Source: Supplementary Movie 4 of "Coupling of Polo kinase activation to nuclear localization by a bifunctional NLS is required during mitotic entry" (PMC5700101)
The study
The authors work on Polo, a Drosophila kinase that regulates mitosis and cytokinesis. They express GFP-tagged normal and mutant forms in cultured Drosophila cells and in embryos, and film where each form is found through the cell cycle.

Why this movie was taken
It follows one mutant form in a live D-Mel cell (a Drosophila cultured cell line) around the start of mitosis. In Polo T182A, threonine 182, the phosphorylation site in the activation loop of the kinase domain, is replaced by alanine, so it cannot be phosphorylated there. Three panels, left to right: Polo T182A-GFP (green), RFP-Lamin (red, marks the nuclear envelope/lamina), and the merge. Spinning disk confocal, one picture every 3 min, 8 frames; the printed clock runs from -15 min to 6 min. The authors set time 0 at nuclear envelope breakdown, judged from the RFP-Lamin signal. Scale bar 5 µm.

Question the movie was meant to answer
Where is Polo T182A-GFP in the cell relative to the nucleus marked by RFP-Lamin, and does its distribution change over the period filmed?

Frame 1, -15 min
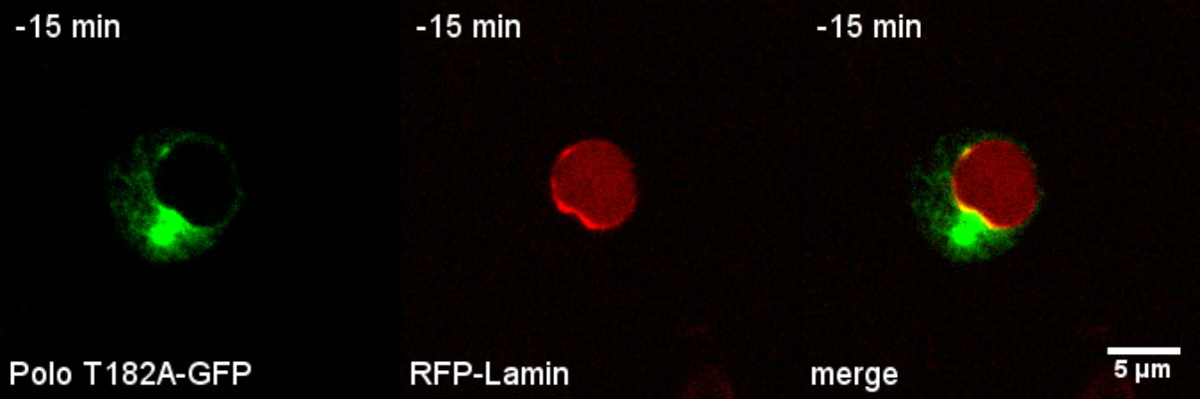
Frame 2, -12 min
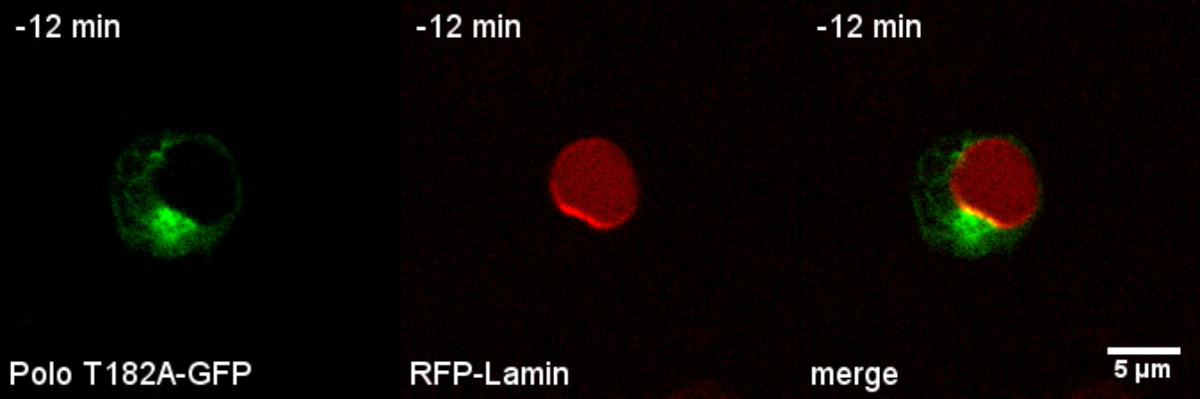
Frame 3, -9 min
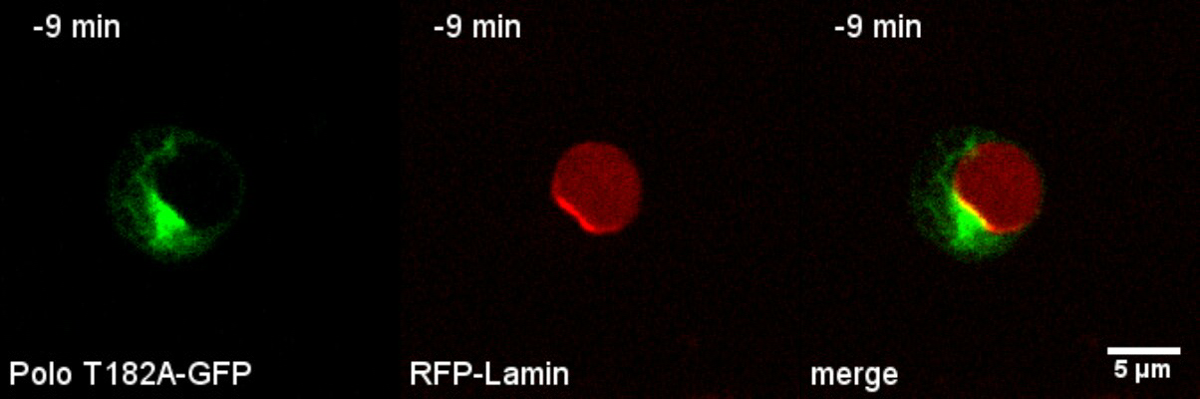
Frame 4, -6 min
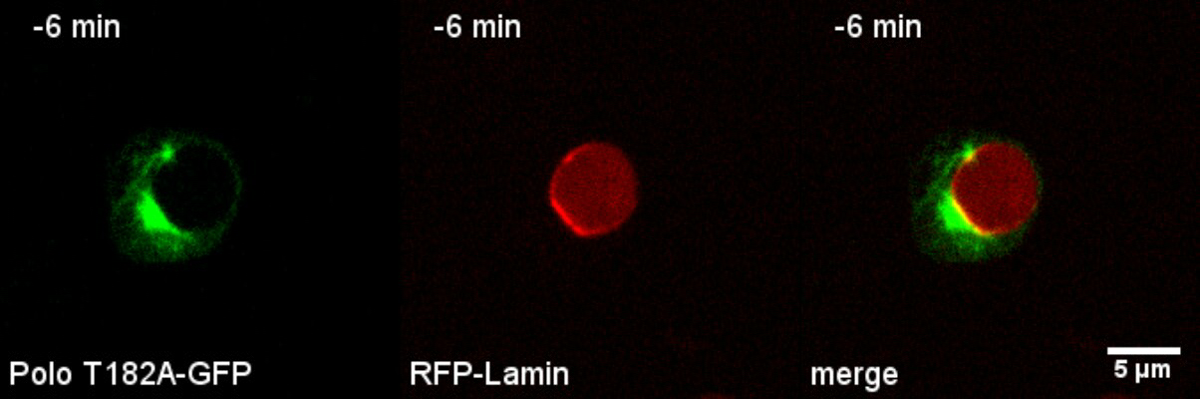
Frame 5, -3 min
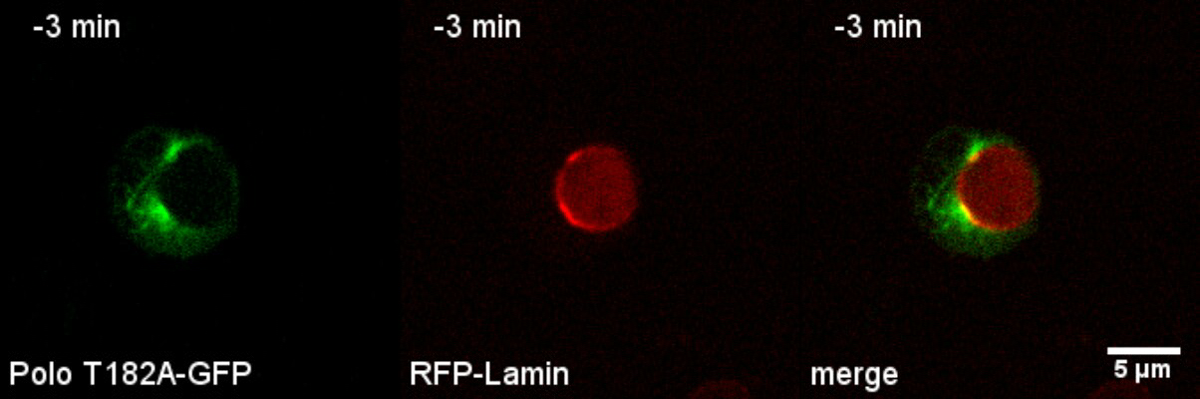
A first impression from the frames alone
Polo T182A stays out of the closed nucleus and enters only as the barrier fails. Seen: the nuclear space is dark for the mutant from -15 to -6 min and filled at 0 min, when soluble lamin has escaped. In the companion film described in the notes, normal Polo accumulates in the nucleus before breakdown. Inference: T182 phosphorylation promotes import or nuclear retention, perhaps by exposing a nuclear localization signal. Cytoplasmic tethering, faster export or misfolding of the mutant would look similar.

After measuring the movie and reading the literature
Unphosphorylatable Polo stays outside until the nucleus leaks
In one filmed fly cell, a form of the Polo kinase that cannot be phosphorylated at its activation site stayed out of the nucleus until the nuclear barrier began to leak, whereas normal Polo in a companion film entered minutes earlier; this is a main result of the paper the movie comes from.

Polo must be switched on by phosphorylation of its activation loop and must reach the nucleus before the envelope breaks. The question here is whether a form that cannot be phosphorylated there, T182A, still gets in. What is untested comes first: in what I read, nobody blocked export, put a strong import signal on T182A, or filmed it in cells without its microtubule anchor Map205, and these movies cannot do so.

In the single T182A cell (1 of 1), green signal in the nuclear core is 0.4 display units at -15 min and 2.2 at -6 min, against about 40 in the cytoplasm, then 6.9 at -3 min and 52 at 0 min. A fixed disc gives the same course. Lamin outside the nucleus rises alongside, from 8.3 to 12.9 at -3 min and 26.8 at 0 min. Entry therefore accompanies leakage, which begins slightly before the printed zero. The black level is clipped, so exact ratios are lost. The same measurement finds early entry in the normal cell, from -9 min, and in the phosphomimetic T182D cell, by -48 min, while lamin is still retained.

The claim should stay with cultured cells. In the T182A embryo none of 36 nuclei was darker than its surroundings: median ratio 1.21, against 1.51-1.73 in the normal embryo. Nuclear accumulation is reduced there, not prevented.

Cause is not visible in the film. Published experiments point to phosphorylation itself: blocking Aurora B removes the phosphate and delays normal Polo but not T182D, and kinase-dead Polo enters normally. The proposed mechanism is that phosphorylation loosens the Polo-box domain from the kinase domain and exposes an import signal. T182D does weaken that contact, but T182A binds like normal Polo, so masking in T182A is inferred. Tethering by Map205 may contribute, since T182A is held on microtubules more strongly. The NLS7A mutant cannot decide this, because its import signal is destroyed.

Nothing here is new. The source paper states that T182A is kept from the nucleus and reaches kinetochores only after breakdown, citing this movie. It shows apparently this cell in Fig 1b, plots ten cells per form in Fig 1c, and gives centromere timings in Supplementary Fig 4b. The T182D and kinase-dead tests suggested by the first reader are in it. A related human mechanism is published. The observation is real, its import interpretation is well supported though not uniquely proven, and it is the paper's headline result.

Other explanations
1) Cytoplasmic tethering by Map205: T182A enhances Map205-dependent sequestration on microtubules (text; 3% or so of T182A cells have midbody Polo against 60% WT, n=100, Supp Fig 5), and this cell has a bright juxtanuclear mass with filaments. I do not count NLS7A or T182A,NLS7A (free of Map205 yet outside) against it, because their NLS is destroyed. Not excluded; may contribute, about 30%, compatible with masking. 2) Faster export or less nuclear retention: not tested in what I read; about 10%. 3) Low kinase activity: T182A has 0.5 of WT activity in vitro, but kinase-dead Polo enters normally; under 3%. 4) Misfolding: T182A retains activity, binds PBD and Map205, and reaches centrosomes and kinetochores; under 5%. 5) Display clipping or an unusual cell: clipping exaggerates darkness, but Fig 1c and Supp Fig 4b give the same timing; under 3%.

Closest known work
PMC5700101 (opened): the source; same mutant, apparently same cell, same quantification and mechanism. Nothing is left as new. PMC8755526 (passages opened): human PLK1; T210 phosphorylation by Aurora A releases dimers and permits importin-dependent entry; same idea, different species, kinase and structural step; cites the source. PMC4462105 (passages opened): human Plk1 activity is seen first in the nucleus, and nuclear sequestration prevents T210 phosphorylation; no T210A import film in the passages read. PMC11682627 (abstract only): Map205 sequesters Polo on microtubules; bears on the tethering rival.

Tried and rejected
Otsu masks redrawn per frame fail once lamin disperses; replaced by a fixed disc. Bleed-through, saturation, bleaching and focus rejected as causes of the dark nucleus. First embryo montage script failed. First embryo ratio attempt missed the WT and NLS7A nuclei because of drift (markers off the nuclei, WT falsely 0.98-1.03), so its WT and NLS7A values were discarded; a check located nuclei in the measured frame, or shift-corrected for T182A. My earlier argument that NLS7A speaks against tethering was withdrawn, because its NLS is destroyed. The -6 to -3 min rise was rejected as new.

